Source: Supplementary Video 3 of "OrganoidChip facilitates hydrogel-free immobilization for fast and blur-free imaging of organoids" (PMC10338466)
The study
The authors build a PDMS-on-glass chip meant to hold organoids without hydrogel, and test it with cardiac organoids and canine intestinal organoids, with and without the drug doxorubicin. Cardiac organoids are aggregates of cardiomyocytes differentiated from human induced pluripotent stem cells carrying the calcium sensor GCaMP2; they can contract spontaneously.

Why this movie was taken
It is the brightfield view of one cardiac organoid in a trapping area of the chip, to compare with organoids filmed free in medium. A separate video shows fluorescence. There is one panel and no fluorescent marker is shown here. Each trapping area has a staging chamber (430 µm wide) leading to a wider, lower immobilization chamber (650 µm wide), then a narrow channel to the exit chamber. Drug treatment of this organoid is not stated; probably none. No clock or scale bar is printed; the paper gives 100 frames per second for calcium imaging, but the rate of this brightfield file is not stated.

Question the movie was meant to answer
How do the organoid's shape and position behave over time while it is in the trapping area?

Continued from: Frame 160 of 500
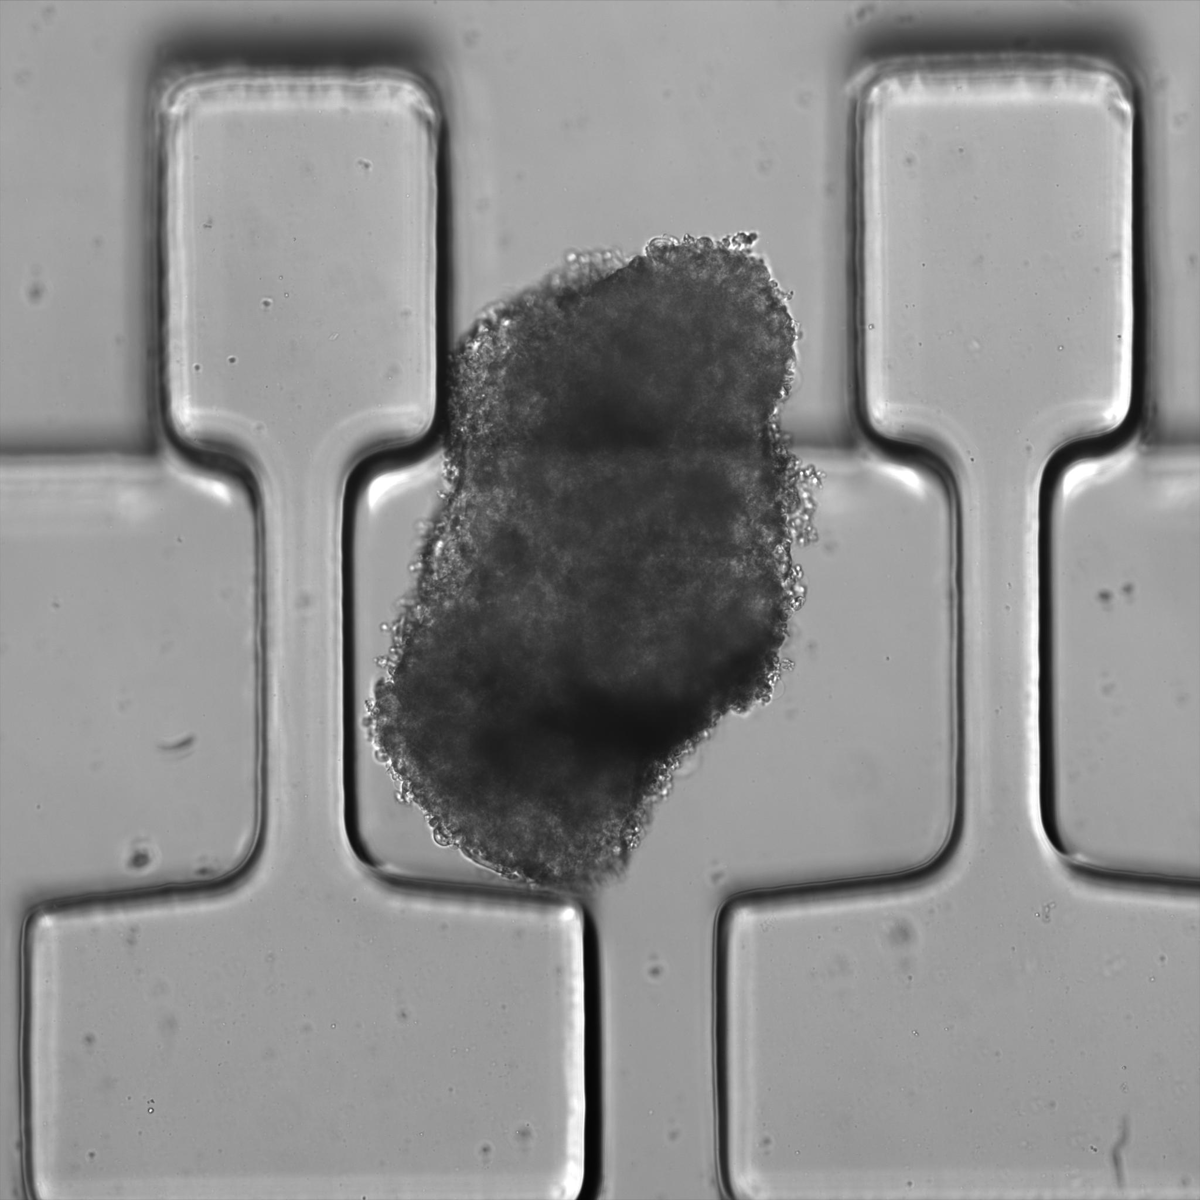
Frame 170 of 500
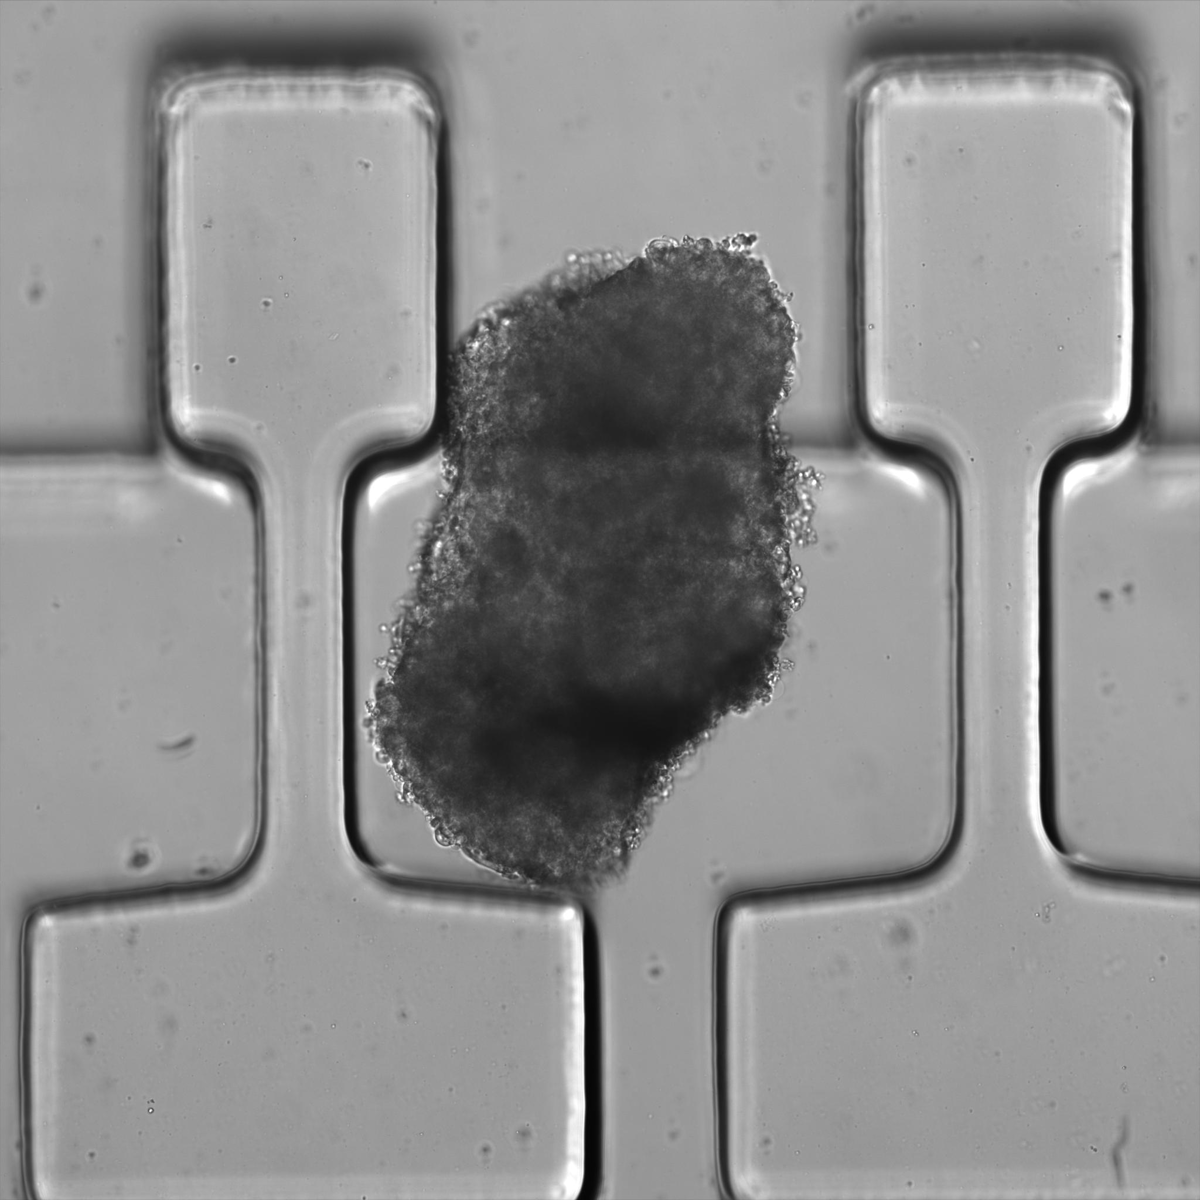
The organoid approaches peak contraction. Its movement slows almost to a stop by frame 170, with the deformation essentially complete. The lower corner-side flank has drawn about 6 µm away from the side wall, the exit end has slid nearly 6 µm toward the channel mouth, and the staging end has withdrawn nearly 4 µm toward the step. The dark spot has moved over 5 µm toward the corner-side flank, which bulges beside it.

These are shifts of only about 1% of the organoid's length. Its ends do not simply approach each other, because the exit end moves the same way as the staging end. The slowing suggests that cross-bridge force now balances the tissue's elastic recoil and its contacts, with calcium probably near or past its maximum. If the file runs at 100 frames per second, contraction has taken about 0.25 s so far. The tissue stays in its seat while pulling.

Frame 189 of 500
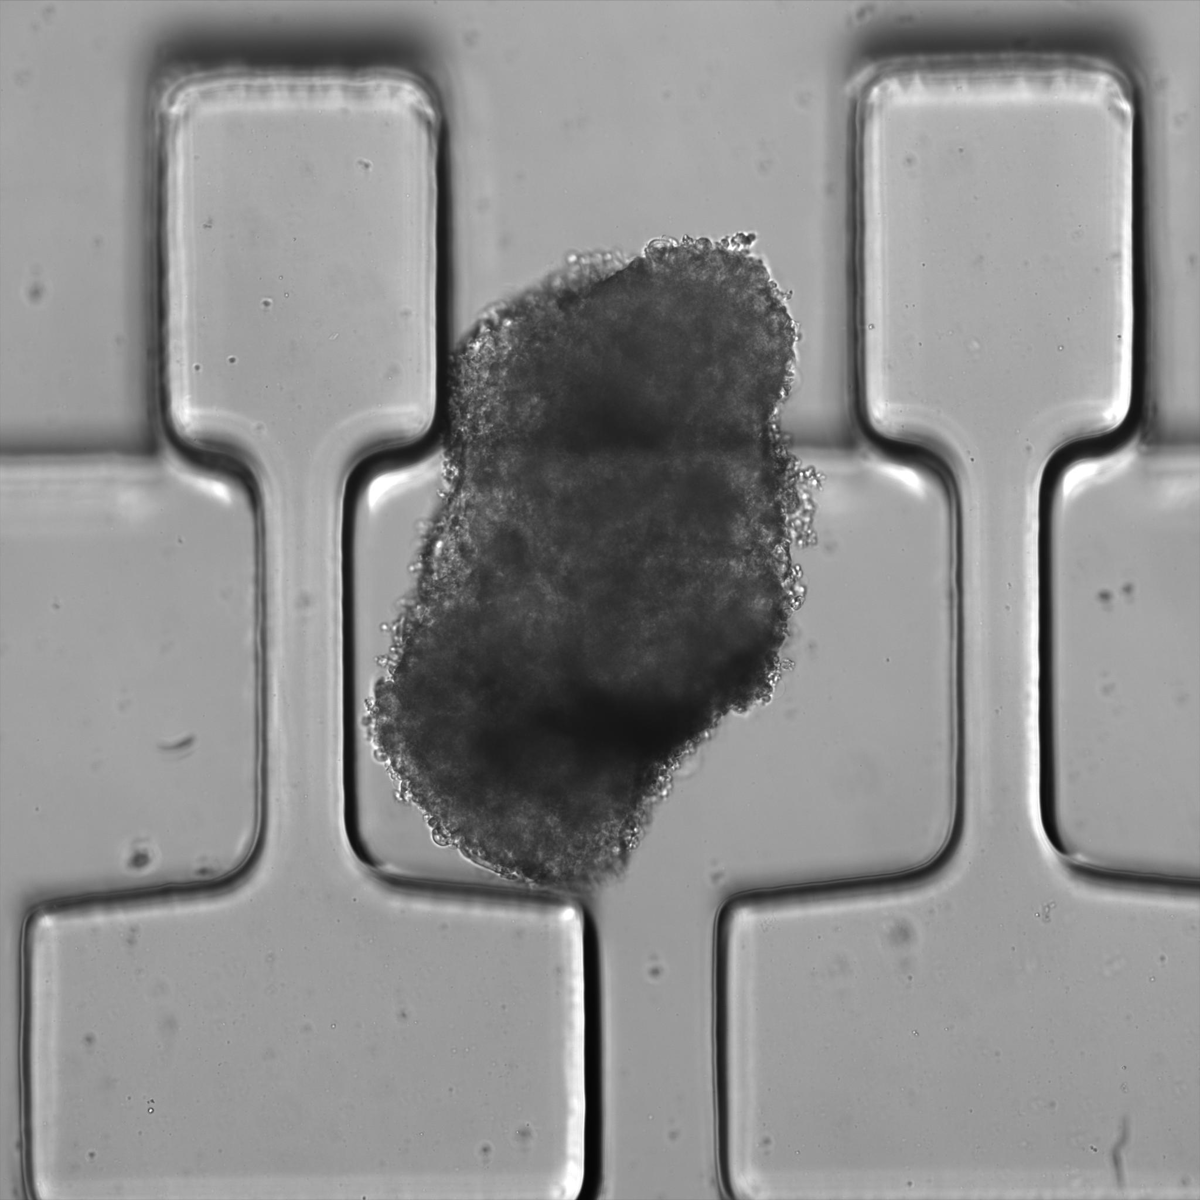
The organoid passes peak contraction at about frame 174 and begins to relax. By frame 189 about three-quarters of the deformation remains on average, as calcium removal presumably lets cross-bridges detach and stretched tissue and matrix recoil.

Relaxation does not start evenly. The lower corner-side flank has already recovered about 40% of its movement back toward the side wall, whereas the corner-side flank just beyond the step has hardly begun to sink back. Cardiomyocytes in the exit part may hold calcium or force for a shorter time than those elsewhere, or simply recoil against less resistance.

If the file runs at 100 frames per second, the rise from onset to peak took about 0.3 s. The exit end slides back from the channel mouth as the force falls, so the push toward the exit was part of the beat and not the start of escape.

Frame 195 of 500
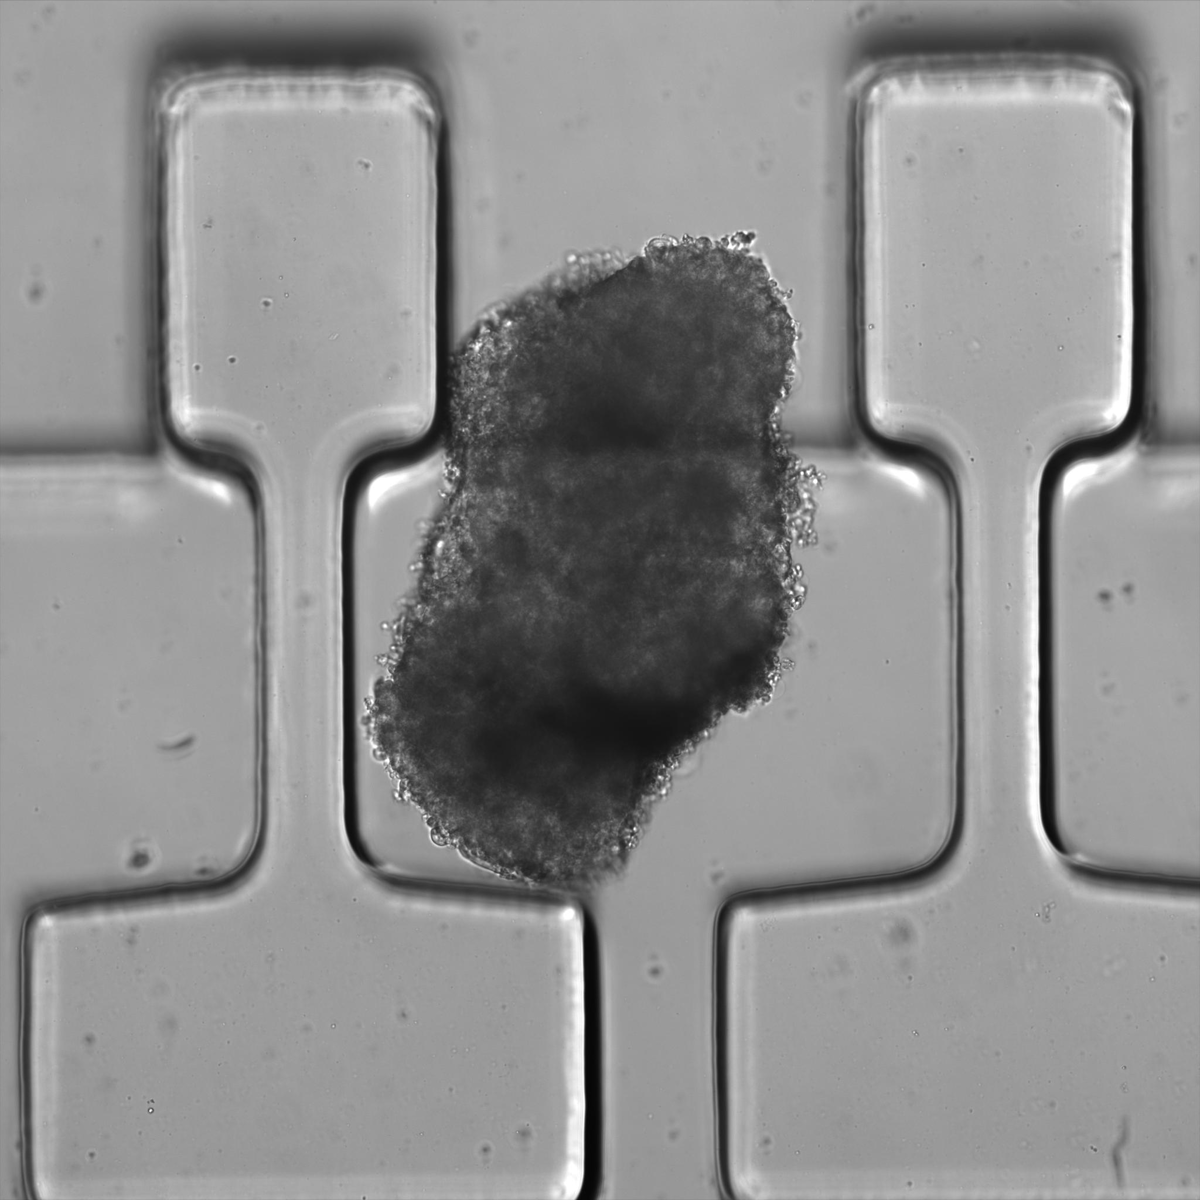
The organoid is relaxing at its fastest, and by frame 195 only about half of the deformation remains. The lower corner-side flank, leading the recovery, is within about 2 µm of its resting place, while the middle and the staging end lag behind. The rounded rim cells return with the edge they sit on.

The recoil is slower than the upstroke of contraction. That asymmetry is typical of heart muscle, where force can rise quickly after calcium release but falls only as calcium is pumped away, cross-bridges detach and the tissue springs back. If the file runs at 100 frames per second, half-relaxation comes about 0.2 s after the peak. The exit end keeps withdrawing from the channel mouth, so the organoid is regaining its seat instead of slipping further.

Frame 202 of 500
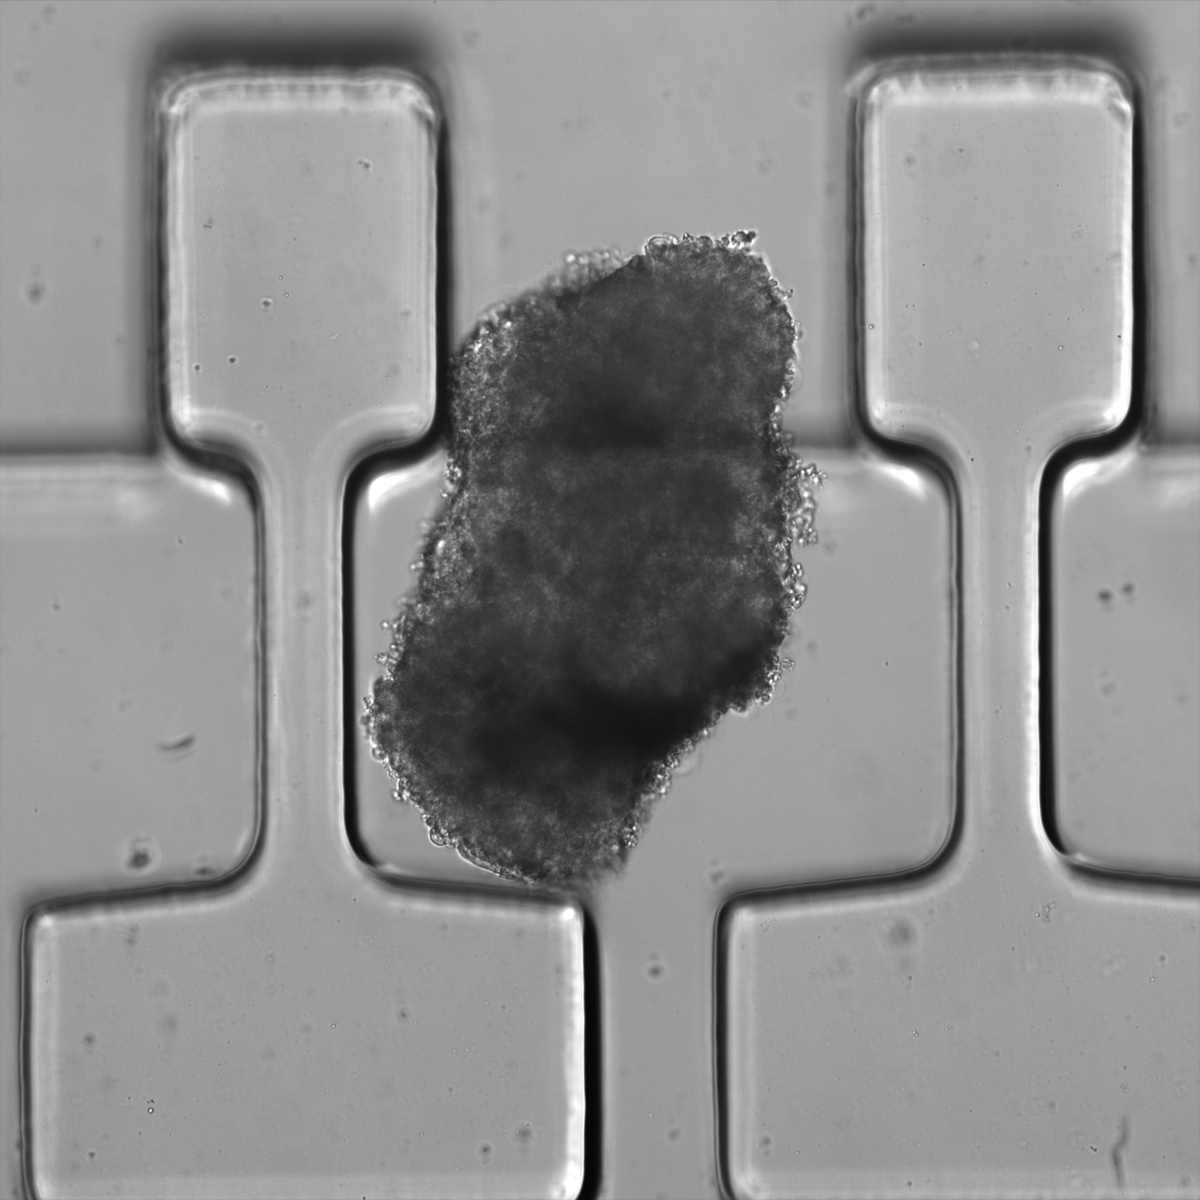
The organoid is well into relaxation, with about 30% of the deformation left by frame 202. The dark spot inside the tissue is moving back from the corner-side flank, the bulge just beyond the step is sinking, and the staging end is extending again. All remain within 2 µm of rest.

The recoil is now slowing. Active force has probably largely decayed, leaving the elasticity and viscosity of cells and matrix to set the pace. If the file runs at 100 frames per second, the beat is a little under 0.6 s old. The parts retrace the directions in which they came, with no sign of tearing, rim-cell loss or slipping toward the exit channel.

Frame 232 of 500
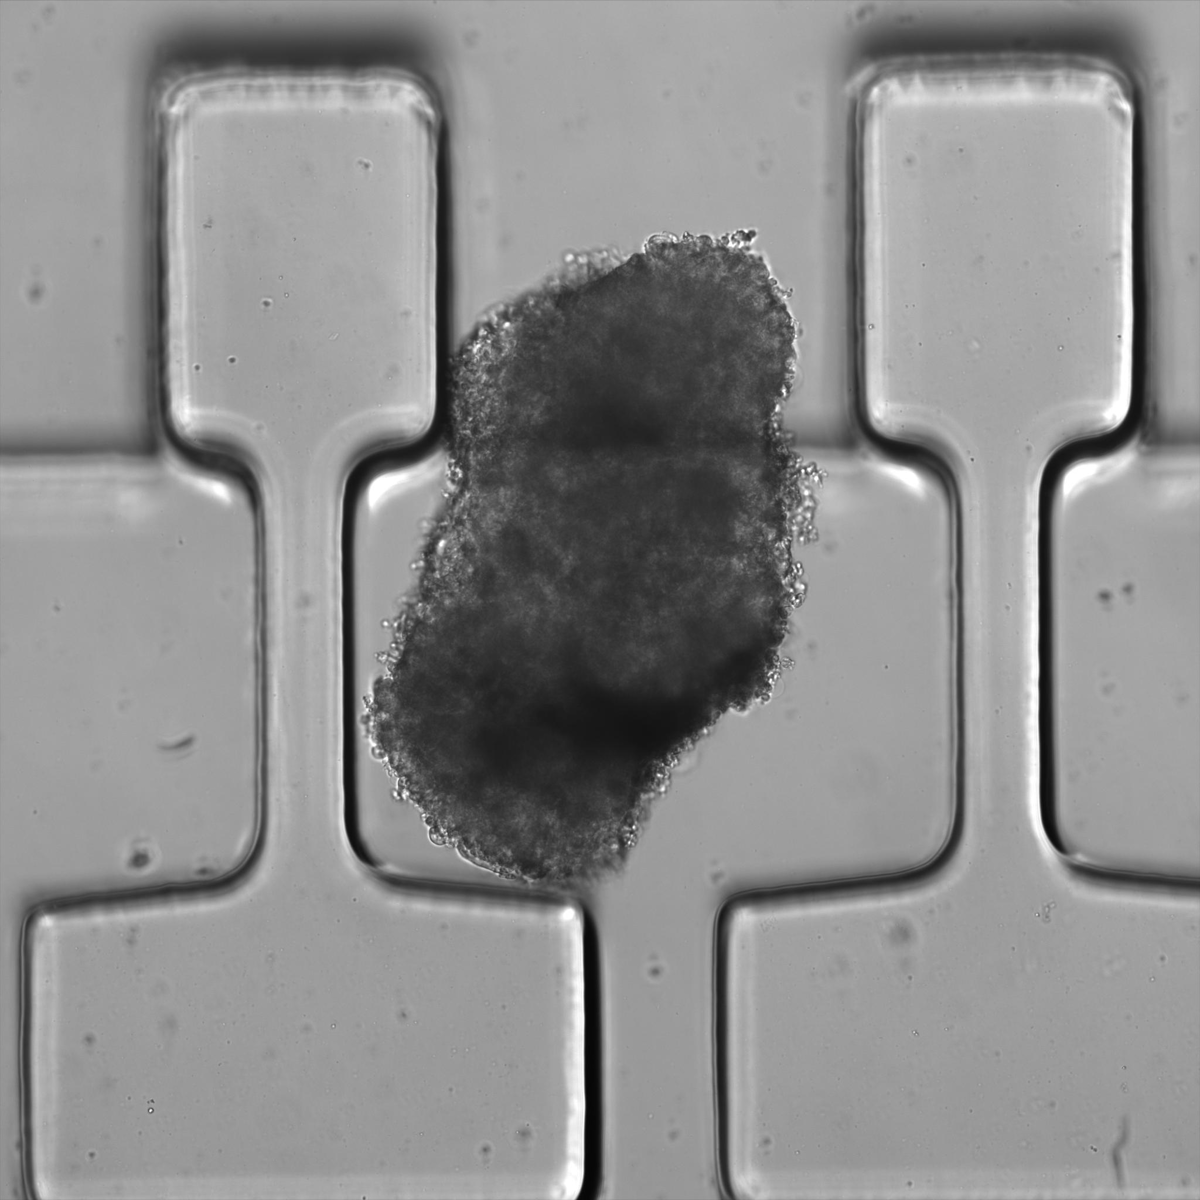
The organoid completes its first recorded beat and returns to rest. By about frame 225 the fast recoil is over, leaving only 0.3 to 0.6 µm of residual displacement, which then fades slowly. The slow tail is probably viscoelastic settling of cells and matrix after active force has gone.

If the file runs at 100 frames per second, the whole beat lasts about 0.8 s, with roughly 0.3 s of contraction and 0.5 s of relaxation. The flanks, rounded rim cells and dark spot are back almost exactly where they were, and the exit end has withdrawn from its push toward the channel mouth. One beat has therefore changed the shape transiently without shifting the organoid, which is direct evidence that its seat withstands its own force, though not of how much the walls contribute.

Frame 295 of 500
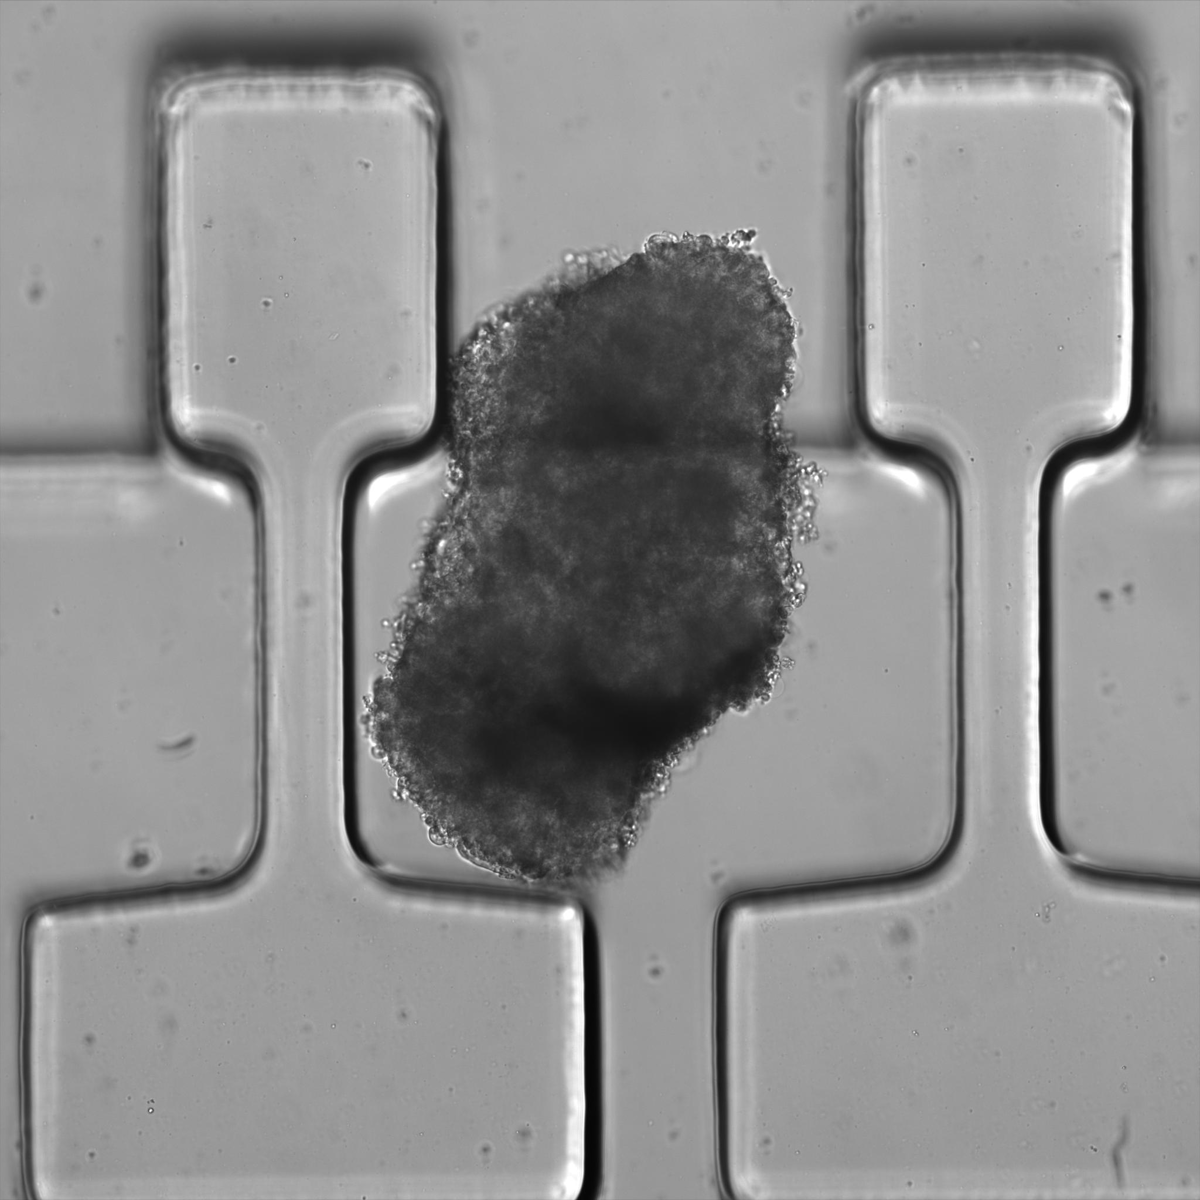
The organoid rests between beats, seated across the step, with no new contraction over these 63 frames. The only motion is slow recovery of about 0.3 µm in the middle and exit end, continuing the tail of the last beat. The rounded rim cells and both flanks keep their places.

During such a pause, pacemaker cells would normally be depolarising toward threshold while calcium stays low, but brightfield shows only the mechanical rest. At 100 frames per second the interval lasts about 0.6 s, and 1.5 s has passed since the beat began. The seat is again stable, now after a beat has tested it. Slow rounding or sagging of the aggregate over hours cannot be judged from a few seconds.

